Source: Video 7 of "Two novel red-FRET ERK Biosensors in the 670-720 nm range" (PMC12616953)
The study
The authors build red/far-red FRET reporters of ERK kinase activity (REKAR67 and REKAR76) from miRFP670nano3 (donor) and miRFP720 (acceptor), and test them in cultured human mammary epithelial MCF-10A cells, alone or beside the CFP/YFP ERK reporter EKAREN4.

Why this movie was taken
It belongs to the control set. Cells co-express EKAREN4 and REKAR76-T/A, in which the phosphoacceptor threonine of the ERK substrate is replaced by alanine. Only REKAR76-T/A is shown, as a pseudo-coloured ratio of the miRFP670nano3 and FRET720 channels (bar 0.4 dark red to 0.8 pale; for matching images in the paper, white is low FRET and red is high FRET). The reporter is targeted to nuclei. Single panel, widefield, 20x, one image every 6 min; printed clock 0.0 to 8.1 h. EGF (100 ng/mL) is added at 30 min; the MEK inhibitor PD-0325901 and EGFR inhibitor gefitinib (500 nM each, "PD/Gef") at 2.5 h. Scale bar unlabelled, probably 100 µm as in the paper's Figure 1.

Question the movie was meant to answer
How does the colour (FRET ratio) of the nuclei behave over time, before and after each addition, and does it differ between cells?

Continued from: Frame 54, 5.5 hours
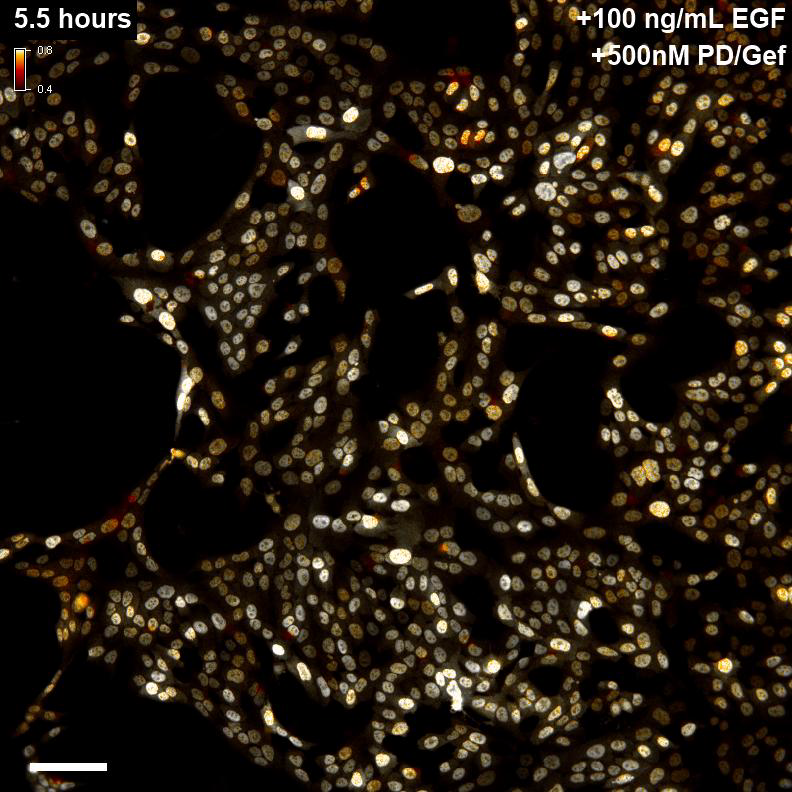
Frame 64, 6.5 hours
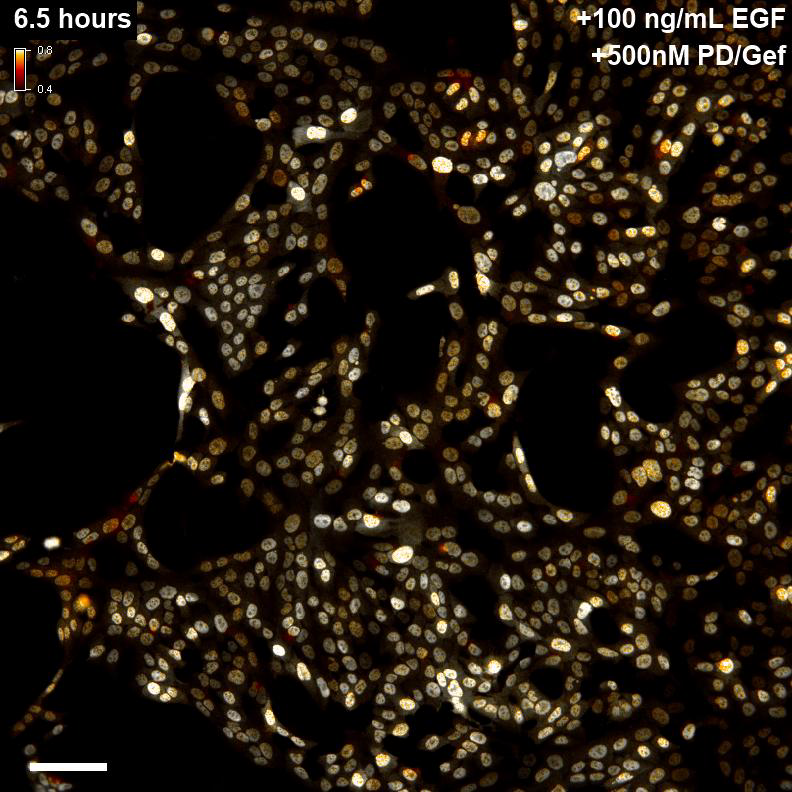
The cells keep a flat T/A reporter ratio more than three hours into the MEK and EGFR block. Pale and lower-ratio neighbours hold their offsets; some nuclei look slightly yellower by 6.5 h, but the median change is under 0.001 ratio units and opposite to loss of ERK phosphorylation.

Cells still enter mitosis. In the central sheet, one cell's reporter spreads into a faint haze at 5.8 h, fills an angular body by 6.0 h, contracts to a ball by 6.2-6.3 h, elongates at 6.4 h and separates into two compact bodies by 6.5 h. Envelope breakdown, rounding, anaphase and cytokinesis fit this timing. It stays pale throughout. A cell at the lower-left margin becomes angular at 5.9 h, is a ball from about 6.0 h and begins to split at 6.5 h, and another near the upper right rounds by 6.4 h.

The irregular lower-centre cell stays ragged for nearly an hour, then settles into two unequal bodies, one above the other, with a faint tail of cytoplasm spreading beyond them by about 6.3-6.5 h. Two bodies that stay attached favour division with slow, untidy re-spreading over detachment, though damaged daughters are possible.

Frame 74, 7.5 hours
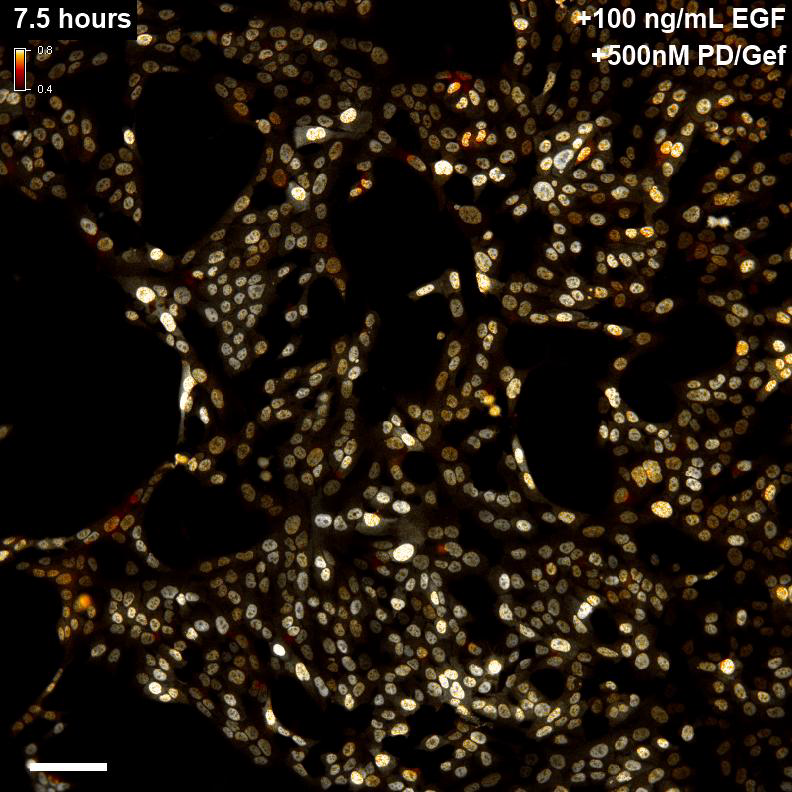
The cells keep progressing through mitosis more than four hours into the MEK and EGFR block, while the T/A reporter stays nearly flat across the sheet. Three cells run almost in step: one in the right-hand sheet, one beside the right-central gap and a dimmer one in the central sheet. The reporter leaves each nucleus by 6.7 h, each cell rounds by 7.0-7.2 h, and each splits in two by 7.4-7.5 h, fitting envelope breakdown, metaphase rounding and anaphase or cytokinesis within about 50 min. Two others, near the upper right and by the upper margin, have already split by 7.0 and 7.2 h.

The right-hand cell stays pale, while the one by the gap has a moderately lower ratio throughout. Both pass through the same stages, so mitotic kinases alone are unlikely to explain this difference; a stable per-cell offset fits better, although rounding can also alter background. The lower-left margin cell is no longer a bright ball and dimmer bodies lie there, probably daughters. Other nuclei keep their offsets, and the slight yellowing, a median near 0.001-0.002 ratio units below baseline, is opposite to loss of ERK phosphorylation.

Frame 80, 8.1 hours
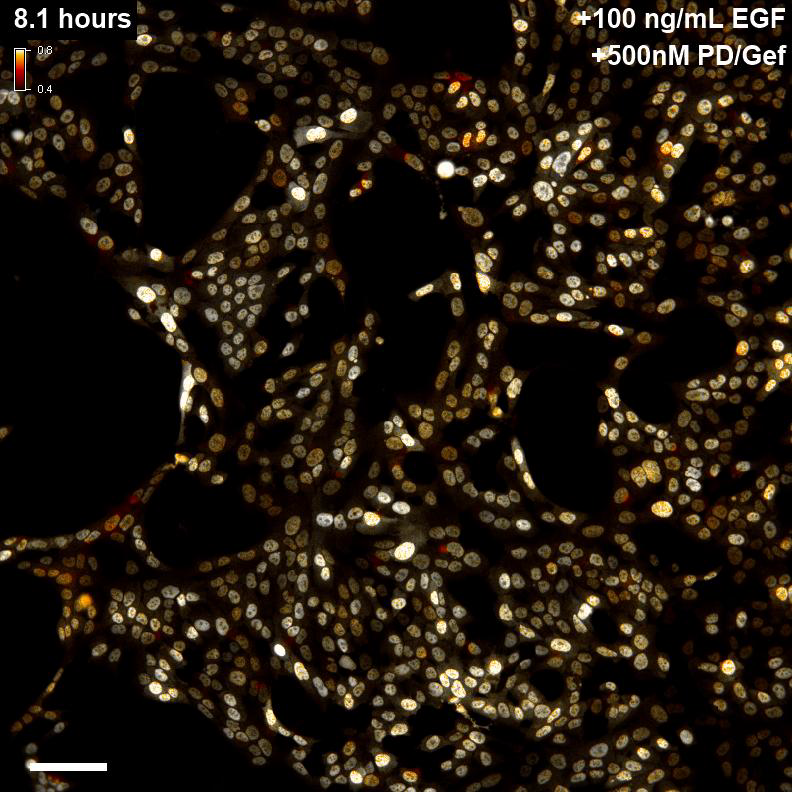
The cells end the movie still entering and finishing mitosis about five hours into the MEK and EGFR block, with no large shared change in T/A ratio; two thirds of nuclei are slightly yellower than at baseline, by a median near 0.001. At the rim of the upper-central gap, one bright nucleus releases its reporter between 7.5 and 7.6 h, revealing an angular body with a long tail. The body contracts within 6-12 min and is a smooth ball by 7.9 h, while the tail thins to a beaded thread, probably a retraction fibre keeping the cell anchored for re-spreading. Envelope breakdown and mitotic rounding fit this best; division is not yet seen. The cell stays pale throughout.

The pair beside the right-central gap loses its compact form and dims, as expected of daughters flattening, and keeps its lower ratio; the right-hand pair moves apart and stays pale. The two bodies left by the ragged lower-centre cell turn granular and shed small pieces, so those probable daughters may be dying.

Ratio offsets thus survive division as well as EGF and inhibitors. Differences between cells are therefore probably set by expression, maturation or background, not ERK, which the companion EKAREN4 movie of the same field shows switching on and then off.

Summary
In MCF-10A cells, EGF normally drives EGFR, Ras, Raf, MEK and ERK. In an intact REKAR76, ERK phosphorylates the substrate threonine, FRET rises and the miRFP670nano3/FRET720 ratio falls. The T/A mutant lacks that threonine. Its nuclei held a mixed but stable ratio through baseline (0.0-0.5 h). They turned slightly paler, by about 0.002 ratio units, right after EGF (0.7 h) and again when the PD/Gef label appeared (3.1 h on the printed clock, against 2.5 h planned), and the paling faded each time. Because it went the same way when ERK was switched on and off, the additions themselves (medium background, temperature or pH) are the likeliest cause. From about 4.2 h the ratio drifted down to about 0.001 below baseline, opposite to loss of ERK phosphorylation; background or illumination is probable.

The sheet stayed alive and dynamic. Cells released nuclear reporter, rounded and apparently divided under EGF (at 0.8, 1.2, 1.5, 1.7 and 2.1 h) and at least a dozen times under inhibitors (4.3-7.5 h), with another rounding by 7.9 h. One ragged lower-centre pair may be dying, and a few low-ratio bodies that came or went with the additions were probably debris.

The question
The nuclei kept nearly the same colour before EGF, during EGF and after PD/Gef. Most stayed pale (high ratio, low FRET), with brief, tiny shared paling after each addition and a slow, tiny decline later. Cells differed clearly: lower-ratio nuclei were scattered throughout, commoner toward the right, and largely kept their rank from start to end. Compare 0.0, 0.7, 3.1, 4.2 and 8.1 h.

The movie answers the colour question clearly for large changes, but less well for small ones, because pale values sit near the top of the scale. It cannot itself show that ERK switched. The companion EKAREN4 movie of the same field does: 96% of nuclei fall after EGF, the response partly declines, and it is lost within minutes of the 3.1 h label. In a separate field, intact REKAR76 falls by about 0.06 after EGF and recovers with PD/Gef. Together they support dependence on the phosphoacceptor threonine.

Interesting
1. Cells kept entering mitosis four to five hours into the MEK/EGFR block, with no obvious drop in frequency. They were probably already committed in late S or G2. I am confident of the divisions, but not of the rate, since bright cells are easiest to see. Count mitoses with and without inhibitors, using a chromatin marker and a cell-cycle reporter.

2. Mitotic cells stay pale with the T/A sensor, but in the companion EKAREN4 movie most rounded mitotic cells drop in ratio, even with MEK blocked. CDK1 could phosphorylate EKAREN4's substrate, as proposed for a related sensor in zebrafish (PMC6337290); mixing of nuclear and cytoplasmic signal is an alternative. Confidence is moderate. Test a CDK1 inhibitor in mitotically arrested cells, and intact REKAR76 in mitosis.

3. The ratio offset appears to pass through division: a lower-ratio cell beside the right-central gap gave lower-ratio daughters (6.7-8.1 h), while a pale right-hand cell gave pale ones. Inherited protein amount or maturation could explain this, as could local background. Confidence is moderate, from two cells. Track lineages with background correction, measure both miRFPs, and add biliverdin.

